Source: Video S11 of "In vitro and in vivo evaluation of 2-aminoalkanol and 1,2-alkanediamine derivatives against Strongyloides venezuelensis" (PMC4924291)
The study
The authors test synthetic sphingosine-related aminoalcohols and diamines on cultured infective third-stage larvae (L3) of the parasitic nematode Strongyloides venezuelensis, and in infected mice.

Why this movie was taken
It belongs to a set filmed at 24, 48 and 72 h for diamine 18 (tert-butyl N-(1-aminohexadecan-2-yl) carbamate); this is 48 h. About a hundred L3 per well were kept at 28 °C in water, untreated or with compound (1, 10, 35, 70 and 350 µM were tested). Movement was recorded through an inverted light microscope after stimulation with natural light for 2 min. No fluorescent marker is mentioned. The film is an edited sequence with text cards: the first frame carries the title and the label "Untreated", the last the label "350 µM Diamine 18". Which doses appear between is not stated here. Frame interval, playback speed and scale are not given; many frames are duplicates.

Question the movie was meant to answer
How do larvae move after 48 h with diamine 18, compared with untreated larvae, and does this depend on dose?

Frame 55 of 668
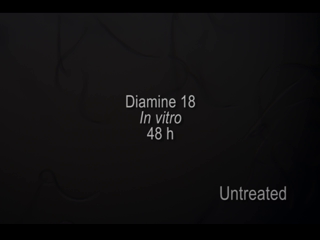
The animals here are infective third-stage larvae of *Strongyloides venezuelensis*, the non-feeding stage that lives on stored reserves until it penetrates a host's skin. In nematodes generally, longitudinal muscles lie along the dorsal and ventral body wall, and motor neurons excite one side with acetylcholine while GABA relaxes the other. Pressurised body fluid and an elastic cuticle turn that alternation into travelling bends. Swimming therefore needs working nerves, muscle, energy supply and membranes all at once, which makes it a useful but unspecific sign of health.

Diamine 18 pairs a 16-carbon chain with an amine, resembling sphingosine. It could plausibly insert into membranes or disturb sphingolipid metabolism, but loss of movement alone would not tell these apart. The experiment asks whether 48 h of exposure weakens the light-stimulated movement, and at what dose.

This opening frame is the untreated baseline, dimmed beneath the title. Several slender larvae are faintly visible, and many are curved: one near the lower left has a tight hook running into a broad opposite bend, as expected when opposing muscle bands contract at different points along the body. These postures suggest retained muscle tone, but a single still cannot show that the larvae are moving; the following frames must test that.

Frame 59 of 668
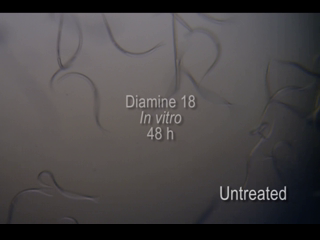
The untreated larvae are actively bending, so after 48 h in water their nerves and muscles still work and their stored reserves still pay for contraction. The hooked larva keeps its tight loop almost in place while its broad bend flattens, and another near the top centre first curls its free end up, then partly lowers it. Below the crossed pair at upper left, a larva swings from a shallow curve into a high arch. Neighbours change shape differently over the same few frames, which argues against drift or a current carrying them passively.

Curvature that changes in one stretch while another holds its bend fits locally controlled contraction of opposing body-wall muscles, probably with the elastic cuticle helping to restore shape. Most larvae gain little ground here, so this is bending more than travel. Without footage from before the light stimulus, how much of it the light evoked stays unknown.

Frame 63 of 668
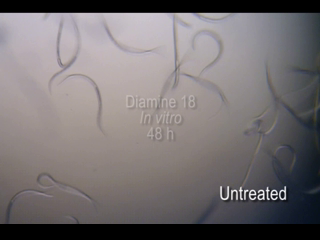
The untreated larvae keep bending strongly, and both directions of shape change occur together: some stretches curl while others straighten. Right of top centre, a larva rolls the free end of its broad arc into an open hook. In the tangle at the right, the lower, wavy body stretch pulls nearly straight, while just beside it another curved body comes to show a clear loop. The hooked larva at lower left holds its loop and swings its free end downward, whereas its arched neighbour hardly changes, again arguing against a shared current.

Straightening after a bend probably combines relaxation of the shortened muscle, contraction on the opposite side and elastic recoil of the cuticle; the film cannot separate these. In *C. elegans*, stretch-sensitive motor circuits help pass bends along the body, and similar coupling is plausible here. Nearly all the change comes in one step, but repeated frames make the following stillness uninformative about a pause or beat rate.

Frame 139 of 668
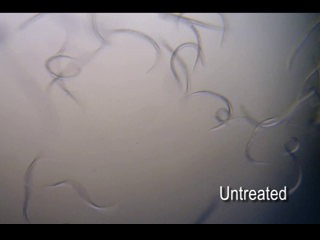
The untreated larvae sustain full, reversing swimming bends, so their motor system can drive both sides of the body in turn. The clearest case is the larva below the central cluster: it switches repeatedly between an arch and the opposite curve, ending arched with its far end near a small coil. One-sided muscle tone or elastic recoil to a resting shape would not give such reversals; dorsal and ventral muscles must be contracting alternately, probably under reciprocal excitation and inhibition. It stays in roughly the same area, so strong bending still yields little travel.

The hooked larva at lower left opens its loop, nearly straightens, arches and finishes as an S-shaped wave. The earlier held loop was therefore a passing posture, not a fixed contracture. Its neighbour, which hardly changed before, now straightens and reverses its bow, so that stillness was temporary. Tight coils also form and loosen among the entangled animals, so coiling alone should not count as drug damage later.

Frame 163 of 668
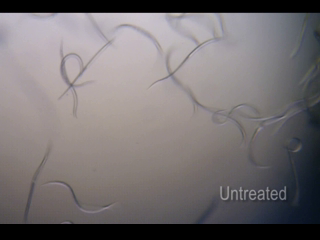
The untreated larvae still pass bends along their bodies, and separate body regions can act independently. At the right, one larva keeps the same tight coil at one end at every sampled moment, while the rest of its body bows one way, straightens, bows the opposite way and straightens again. Muscle in the coil is probably staying shortened on one side while the remaining muscle alternates, although the coil could also be caught on something. The coil in the central cluster persists too, so sustained coiling occurs without drug and cannot by itself signal poisoning.

The S-shaped larva at lower left flattens, throws its body into a single deep arch, then returns to an S in nearly the same place, completing the sequence in about 19 film frames. That return fits a repeating wave generated by its motor circuit, and it gives a beat length for a healthy larva, in frames because real time is unknown. This vigorous bending with little travel is the baseline for judging treated larvae.

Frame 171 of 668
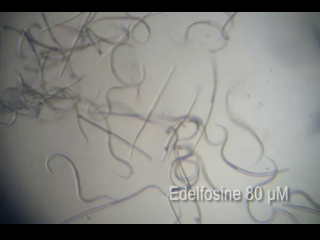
The movie now cuts to a different group of larvae, labelled edelfosine 80 µM, so the change of posture across the cut is not a drug response. Edelfosine is an ether-linked lysophospholipid analogue that, in mammalian cells, inserts into membranes and disturbs lipid rafts. It is probably included as a membrane-active reference for the lipid-like diamine, after the same 48 h.

These larvae include hooks, S-shaped waves and tangles, but also several nearly straight bodies, one slanting through the centre. The curves could be active bends or postures held by set muscle or stiff cuticle. The straight bodies could be relaxed, paralysed or caught mid-stroke, since untreated larvae also straighten briefly. Only later frames can decide.

The untreated larvae were still swimming to the end: the lower-left S flattened and became an arch, its straight neighbour bent into a wave, and the upper-left loop opened. Their motor systems therefore showed no sign of tiring.

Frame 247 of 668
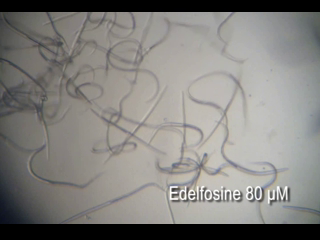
Edelfosine at 80 µM has not abolished movement: many larvae still bend in both shallow and deep curves, so nerve, muscle and energy supply still work in them. The free larva right of centre goes from an S to a single arch, then repeatedly straightens and arches again. Near the top, another curls into a C and straightens over and over, about every 30 film frames, rocking the neighbour that meets its tip. The hooked larva at lower left opens its hook and stretches into a shallow wave. In the central cluster, the coils unwind and the bodies regroup around a new crossing point.

Other larvae look inactive. The long one at the bottom centre keeps the same kinked shape throughout, and the slanting central one stays rod-straight while its angle and position shift, probably because active neighbours push it. Such rigid displacement needs no muscle work. These could be paralysed or dead, or merely resting, which is possible because an untreated larva also held still before moving again.

The group therefore looks mixed, perhaps because larvae differ in drug uptake or tolerance. The two swimmers followed change posture about as fast as untreated larvae, each losing a given pose within about six frames, so edelfosine seems to leave some animals fully active and others still, with no evident slowing in the active ones.

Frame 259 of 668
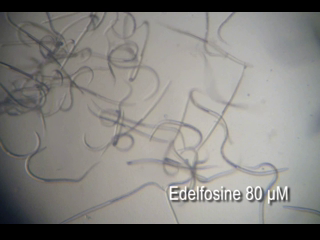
The edelfosine-treated larvae remain split between active benders and ones that hold their shape, so 48 h at 80 µM leaves the motor system working in at least part of the group. In the knot at lower centre, a larva unrolls its upturned free end and extends it outward almost straight, while the tangled remainder stays in place. At upper right, a blurred body passes from a high arch to the opposite bow and then flattens. If this is one animal, which the overlap makes likely, its opposing muscle bands are still taking turns, as in controls. The flattened loops left of centre open into a hook and a small ring.

Meanwhile the straight slanting larva stays rigid, shifting only slightly, and the nearby hairpin-shaped larva and the kinked one at the bottom keep their bends. Inactivity here thus comes in both straight and curved forms; the fixed bends could reflect sustained contraction, a stiff cuticle or mere rest. Whether edelfosine causes it remains uncertain, since untreated larvae also paused.

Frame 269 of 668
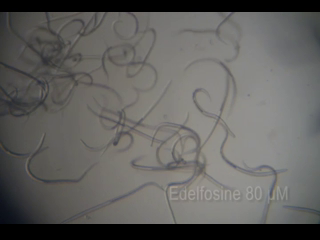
At 80 µM edelfosine, part of the group is still bending as this clip fades out, so the drug has not stopped the motor system in these larvae by 48 h. The clearest case is a wavy larva right of centre, whose free hooked end curls further into a rounded, nearly closed loop while the rest of its body stays in place. No neighbour visibly pulls that end, so one-sided contraction is likely. At upper right, the blurred swimmer that had been wavy takes up a broad arch, although it overlaps the long slanting body beside it and I cannot be sure which end belongs to which animal. In the lower-centre knot, the end that had stretched out straight now bends back at its tip while bodies beside it round into loops, through contraction of its own or pulling by entangled neighbours.

The straight larva near the centre and the kinked one at the bottom still hold their shapes. Their stillness has now lasted through all the edelfosine views sampled, which makes a brief pause less likely but cannot separate paralysis or death from long rest. Edelfosine therefore looks at most partly immobilising here.

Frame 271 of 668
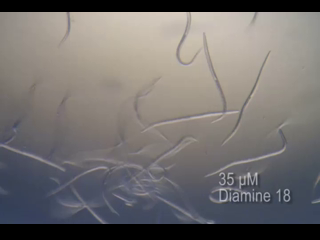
A different group of larvae now appears, kept with 35 µM diamine 18, so the change from curved to straighter bodies across this cut is a difference between groups, not a response caught in progress. More of these larvae lie straight or only gently curved than in the untreated or edelfosine views: a long rod and a slender, barely sinuous body almost meet right of centre, and others run straight out of the tangle below. If those postures persist, the body-wall muscles have probably stopped generating bends, through failed nerve drive, muscle, energy supply or membrane integrity. Straightness alone cannot show this, because swimming larvae also pass through it.

Not all are straight. One larva near the top holds a smooth hook, another at the right is sharply bent near one end, and the tangle contains curved bodies. These bends could be active strokes or fixed shapes. The oblique lighting also differs, so the larvae's brighter edges say nothing about tissue damage. Later frames must show whether anything moves.

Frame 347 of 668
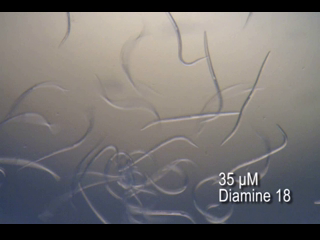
At 35 µM diamine 18, many larvae still swim after 48 h, so the compound has not shut down nerve, muscle or energy supply across the group. The opening impression of mostly straight bodies therefore understated their activity. The most vigorous animal, a free larva beyond the left end of the long rod, beats so fast that its body smears into a fan, completing a full back-and-forth bend in roughly 13 film frames, at least as fast as the untreated larva timed earlier. Just below it, a larva curls its free end into a ring, holds it, opens into an S, curls into a ring a second time and then straightens into a shallow wave. Another at far left also coils, and its ring later opens. Around the tangle, bodies repeatedly loop and sweep outward, as active contraction would produce.

The long rod and the two slender larvae beside it barely change, so they could be paralysed, dead or resting. The hooked larva near the top only gradually opens its bend, its tip meeting a still neighbour; weak muscle activity, passive recoil or a push could explain this. This mixture resembles edelfosine's, perhaps reflecting unequal uptake or tolerance: the fast swimmer shows no slowing, so any drug effect here lies in how many larvae move. Without counts, a partial effect remains unproven.

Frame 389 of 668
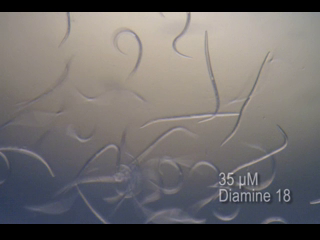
At 35 µM diamine 18, many larvae still have both sides of the body wall working in turn. The free larva left of top centre bows one way, reverses repeatedly and ends tightly hooked; the one at the left end of the long rod goes from a shallow S to a high arch, then a trough, and finally a low wave. Such reversals need alternating dorsal and ventral contraction, so reciprocal motor drive survives in these animals.

The hooked larva near the top pulls its tip off its motionless neighbour. Its bend keeps the same side but moves further along the body, sharpens into an acute hook and then rounds off again. With no visible pusher, muscle activity of its own is now more likely than passive recoil, although it does not show that the opposite side is working, and part of its body is out of view.

The long rod and its two slender neighbours remain fixed, and the sharply bent larva at the right largely keeps its shape. This persistence makes paralysis or death more plausible than a brief pause, but untreated larvae also rested, so the drug's share is unproven.

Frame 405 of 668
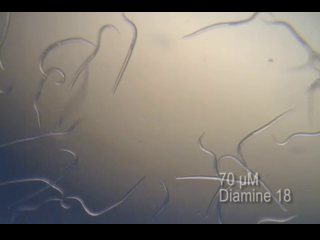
The 35 µM larvae keep swimming to the end of their clip. The tightly hooked larva at upper left uncurls through a double bend into a long, gentle curve, while the one below it flattens its arch into a trough, straightens and then bows slightly the other way. The long rod and its two slender neighbours never change shape, even as a moving larva bends across one of them, so that group stays split to the end.

The movie then cuts to a different group at 70 µM diamine 18. These larvae show hooks, S-waves and an end curl at upper left, beside a few nearly straight bodies, so doubling the dose has not produced uniform straightening. The bends could be swimming strokes or postures held by contracted muscle or stiff cuticle. Some blurred bodies may be moving, but defocus would look similar. Fewer larvae in view probably reflects the field chosen and says nothing about survival.

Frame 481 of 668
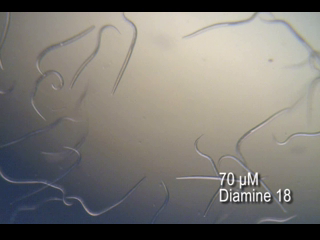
At 70 µM diamine 18, some larvae still swim after 48 h, but most in this view now hold their shape. The blurred free swimmer at left throws its body into a deep C and back three times, about every 15 film frames, so its beat is as quick as an untreated larva's. It then stops in a J, with only its lower end flicking, before sweeping again. The larva above it flattens its arch into a shallow wave, turns its free end up into an S, straightens and repeats this once, about 38 frames later, so its opposing muscles still take turns, but more slowly. A larva at the lower left edge curls its straight end upward late in the interval. Nerve, muscle and energy supply have therefore not failed in every animal.

By contrast, the two hooked larvae beside the active pair, the S-curved one at the right edge and the straight rod near the knot barely change, and the long bent larva above the knot only swings its free end slightly. The fixed curves could reflect sustained contraction, stiff cuticle or rest. Fewer active swimmers than at 35 µM hints at a dose effect, but uncounted animals in one field cannot establish it.

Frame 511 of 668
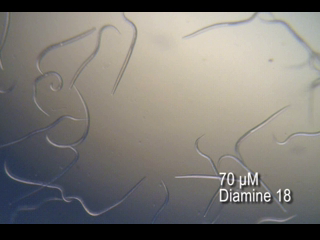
At 70 µM diamine 18, a few larvae still drive strong, reversing bends, while most of the group stays fixed. The free swimmer at left bows one way, throws its body into the opposite curve, then returns to a deep J that it largely keeps, its lower end still flicking. Dorsal and ventral muscles must therefore still take turns in this animal. A second body swings into a U below the knot and withdraws, and the larva at the lower left edge raises its end and holds it there.

The coil at upper left tightens only slightly, and the larva hooked over it, active earlier, now hardly moves, so activity can pause without being lost. The two hooked larvae beside it, the S-curved one at the right edge and the rod at the knot remain unchanged. Their prolonged stillness fits paralysis, or simply rest. The surviving swimmers' strong bends suggest differing susceptibility between larvae rather than uniform weakening, but this is a guess.

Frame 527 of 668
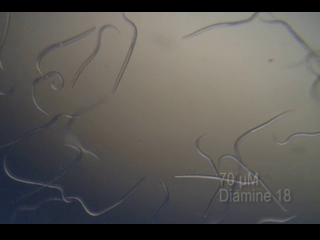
At 70 µM diamine 18, the free swimmer at left is still beating strongly as the clip fades out, so 48 h of exposure has not disabled its motor system. It holds its deep J for most of the interval while only the lower end flicks and curls further inward. It then reverses quickly into the opposite curve. The held J was therefore a pause, not a contracture, and muscle on the other side could still take over, probably with reciprocal nerve drive.

Out-of-focus bodies at the upper right edge also re-curve, so this animal is probably not the only active one. The long bent larva above the knot lowers its free end slightly while keeping its bend, which weak muscle activity or a tug from neighbours could explain.

The two hooked larvae, the S-curved one, the rod and the larva with its raised end at lower left stay fixed. Immobility is thus widespread in this field but incomplete, and without counts or a recovery test it cannot be equated with death.

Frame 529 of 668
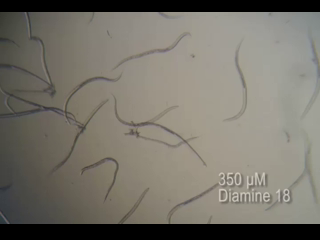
A different group of larvae now appears, kept for 48 h in 350 µM diamine 18, so their postures across this cut are not a response caught in progress. Most bodies are curved rather than rod-straight: one near the top holds a shallow wave, another right of centre a J, and one at lower left an abrupt hook. If these shapes persist, the larvae have probably lost the alternating muscle drive still seen in some animals at 70 µM. Curvature alone cannot show this, because swimmers pass through the same shapes.

Several bodies look mottled and unevenly dark along their length, and irregular clumps lie against some ends and crossings. Tissue breakdown or leaked contents could explain this, but so could precipitated compound or debris, and the brighter lighting also changes how the interior looks. Whether any larva can still bend must come from the following frames.

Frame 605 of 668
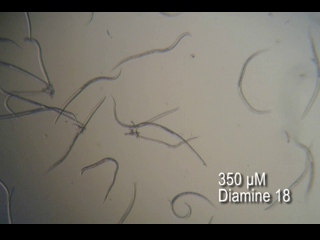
Even at 350 µM diamine 18, several larvae still bend after 48 h, so nerve, muscle and energy supply have not failed throughout the group. The J-shaped larva at the right first straightens its lower hook, then carries it over to the opposite side and becomes a broad C. The J was therefore a passing posture, and my suggestion of lost alternating drive does not hold for this animal. A larva at the bottom edge arches, straightens and then bows the other way, also needing opposing muscles in turn, while its neighbour rolls into a coil and largely keeps it.

These movements are slow. The right-hand larva needs about 70 film frames to pass from J to C, and the bottom-edge larva about 50 to go from arch to opposite bow; an untreated larva took about 10 for a comparable half-beat. Other clips being shown faster could contribute, but frames repeat at a similar rhythm in all of them. Weak excitation, low energy or failing muscle could explain it; in *C. elegans*, losing GABA transmission also lowers swimming frequency [PMC7986531].

The shallow-wave larva, the abruptly hooked one and the kinked, mottled one in the central crossing hold their shapes, fitting paralysis, death or rest. The larva with the deep bend left of centre straightens its lower end, perhaps by weak contraction or recoil.

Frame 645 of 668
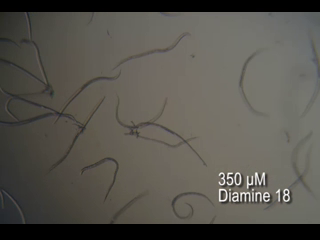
At 350 µM diamine 18, some larvae are still bending back and forth as the clip fades out, so 48 h at the highest dose has not silenced the motor system in all of them. The bottom-edge larva straightens from its bow, passes through a shallow wave into an arch and flattens again. An out-of-focus body at the right edge swings from one bow into the opposite C, then partly straightens. Such reversals need dorsal and ventral muscles in turn. Each swing takes about 30 film frames, some three times longer than an untreated half-beat, so alternation survives but its drive looks sluggish. At the central crossing, a straight free end curls gradually upward and then mostly holds, probably by one-sided contraction.

The right-hand C and the coil change only slightly, so active animals also pause. The shallow-wave, hooked and mottled larvae stay fixed throughout, which fits paralysis or death better than a brief rest, though neither is proven. Immobility looks commoner than in controls, but one uncounted field per dose cannot establish a graded response.

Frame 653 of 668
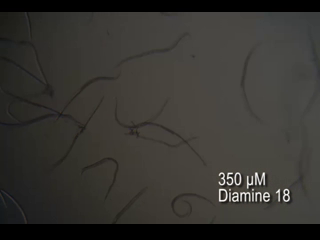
At 350 µM diamine 18, a few larvae are still changing shape as the clip darkens. The right-hand C opens into a shallower arc, mostly early in the interval and then slightly further. Its near-stillness in the previous interval was therefore a pause. The out-of-focus body near the right edge also loses most of its bow and becomes almost straight. Both are relaxing a bend, which could mean contraction of the opposite muscle band or simply release of the shortened side with recoil of the cuticle. No new reversal is visible here, so this interval alone does not prove alternating drive.

The coil keeps its ring, and the curled end at the central crossing eases only slightly. The shallow-wave, hooked and mottled larvae stay fixed, still fitting paralysis or death without proving either. After 48 h, then, the highest dose leaves a mixed group, with some motor function surviving beside widespread immobility.

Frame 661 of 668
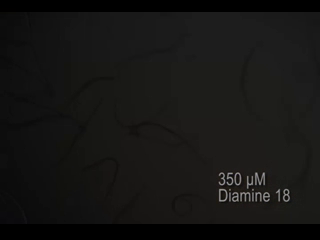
At 350 µM diamine 18, at least one larva still appears to be working its muscles as the film fades to black. The out-of-focus body near the right edge, almost straight before, begins to curve and then becomes clearly bowed. Bending again after straightening is hard to explain by recoil alone, so renewed one-sided contraction is likely. The new bow lies on the same side as its earlier one, before it swung into the opposite C, so it has probably completed a whole beat, taking nearly 60 film frames where an untreated larva took about 19. Other blurred bodies overlap it, however, and its outline may combine two animals.

The right-hand C, the coil and the shallow-wave, hooked and mottled larvae show no clear shape change, although the fade could hide small movements. This supports the mixed picture: some larvae stay fixed, while others bend slowly and pause for long stretches. The movie alone cannot show whether the still ones are dead or would recover.

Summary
*Strongyloides* L3 swim by contracting dorsal and ventral body-wall muscles in turn against pressurised fluid and an elastic cuticle, powered by stored reserves. The movie compares separate groups of larvae after 48 h; it does not follow a drug taking effect. Times are film frames because the playback speed is unknown.

Untreated larvae (from 55 until just before 171) bent vigorously, reversed their curves and gained little ground; one beat took about 19 frames, and some larvae coiled or paused. Edelfosine at 80 µM (171–269) left a mixed group, with active benders beside larvae that held their shape. At 35 µM diamine 18 (271 to just before 405), many larvae still reversed their bends, one about every 13 frames, while a long rod and two slender neighbours stayed fixed. At 70 µM (405–527), most larvae in view were still, but one swam in bursts at about 15 frames per beat. At 350 µM (529–661), several larvae stayed fixed, while roughly half the bodies changed shape at some point, slowly: two timed larvae needed about 60 and 85 frames per beat. Motor function therefore persisted in part of every group.

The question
The movie answers this partly. Untreated larvae moved widely (59–169). With diamine 18, movement fell with dose in two ways. First, more larvae stayed still: a few beside many swimmers at 35 µM, most of the field at 70 µM, and about half at 350 µM. Second, the movers at 350 µM were slow, whereas the best swimmers at 35 and 70 µM beat at the untreated pace. The likeness between the larvae's shapes ten frames apart (1 means unchanged) was about 0.2 untreated, 0.4 with edelfosine, 0.5 at 35 µM and 0.9 at both 70 and 350 µM. The drop in movement therefore lies between 35 and 70 µM, and 350 µM did not stop all movement. In the companion 24 h film this likeness rises with each dose; at 72 h even untreated larvae move less, and 350 µM is not the stillest group. The 1 and 10 µM doses are not shown. One field per group, unknown playback speed and differing lighting prevent a firm dose-response, and stillness does not prove death.

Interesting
1. Larvae at 350 µM still alternated their bends but three or more times slower than the untreated larva timed (529–661). In *C. elegans*, losing GABA transmission lowers swimming frequency [PMC7986531]; low energy or failing muscle could do the same. The slowness is clear in this field, its cause a guess, and a larva at 350 µM in the 24 h film still beat quickly, so it may develop with time. Film at a known frame rate, score beat frequency per larva, and measure ATP.

2. Fast swimmers lay beside motionless larvae at 35 and 70 µM, and the still ones held different shapes: rods, hooks and S-curves. Unequal uptake is plausible: among tested dyes, only positively charged ones entered and immobilised these L3 [PMC11434980], and diamine 18's free amine is probably charged. The shapes could reflect flaccid paralysis, sustained contraction or stiffening after death. I am sure of the mixture, not of its meaning. Measure compound in sorted active and still larvae, and test still ones with touch, washout and a viability dye.

3. Some larvae at 350 µM looked mottled, with clumps against bodies and crossings (529). This could be tissue breakdown, leaked contents, or precipitating compound, which might also limit the effective dose. Similar clumps occur in the companion films at 70 µM (24 h) and with edelfosine (72 h), so they are not special to the highest dose. Confidence is low. Image drug-only wells, measure dissolved compound, and examine larvae by electron microscopy.

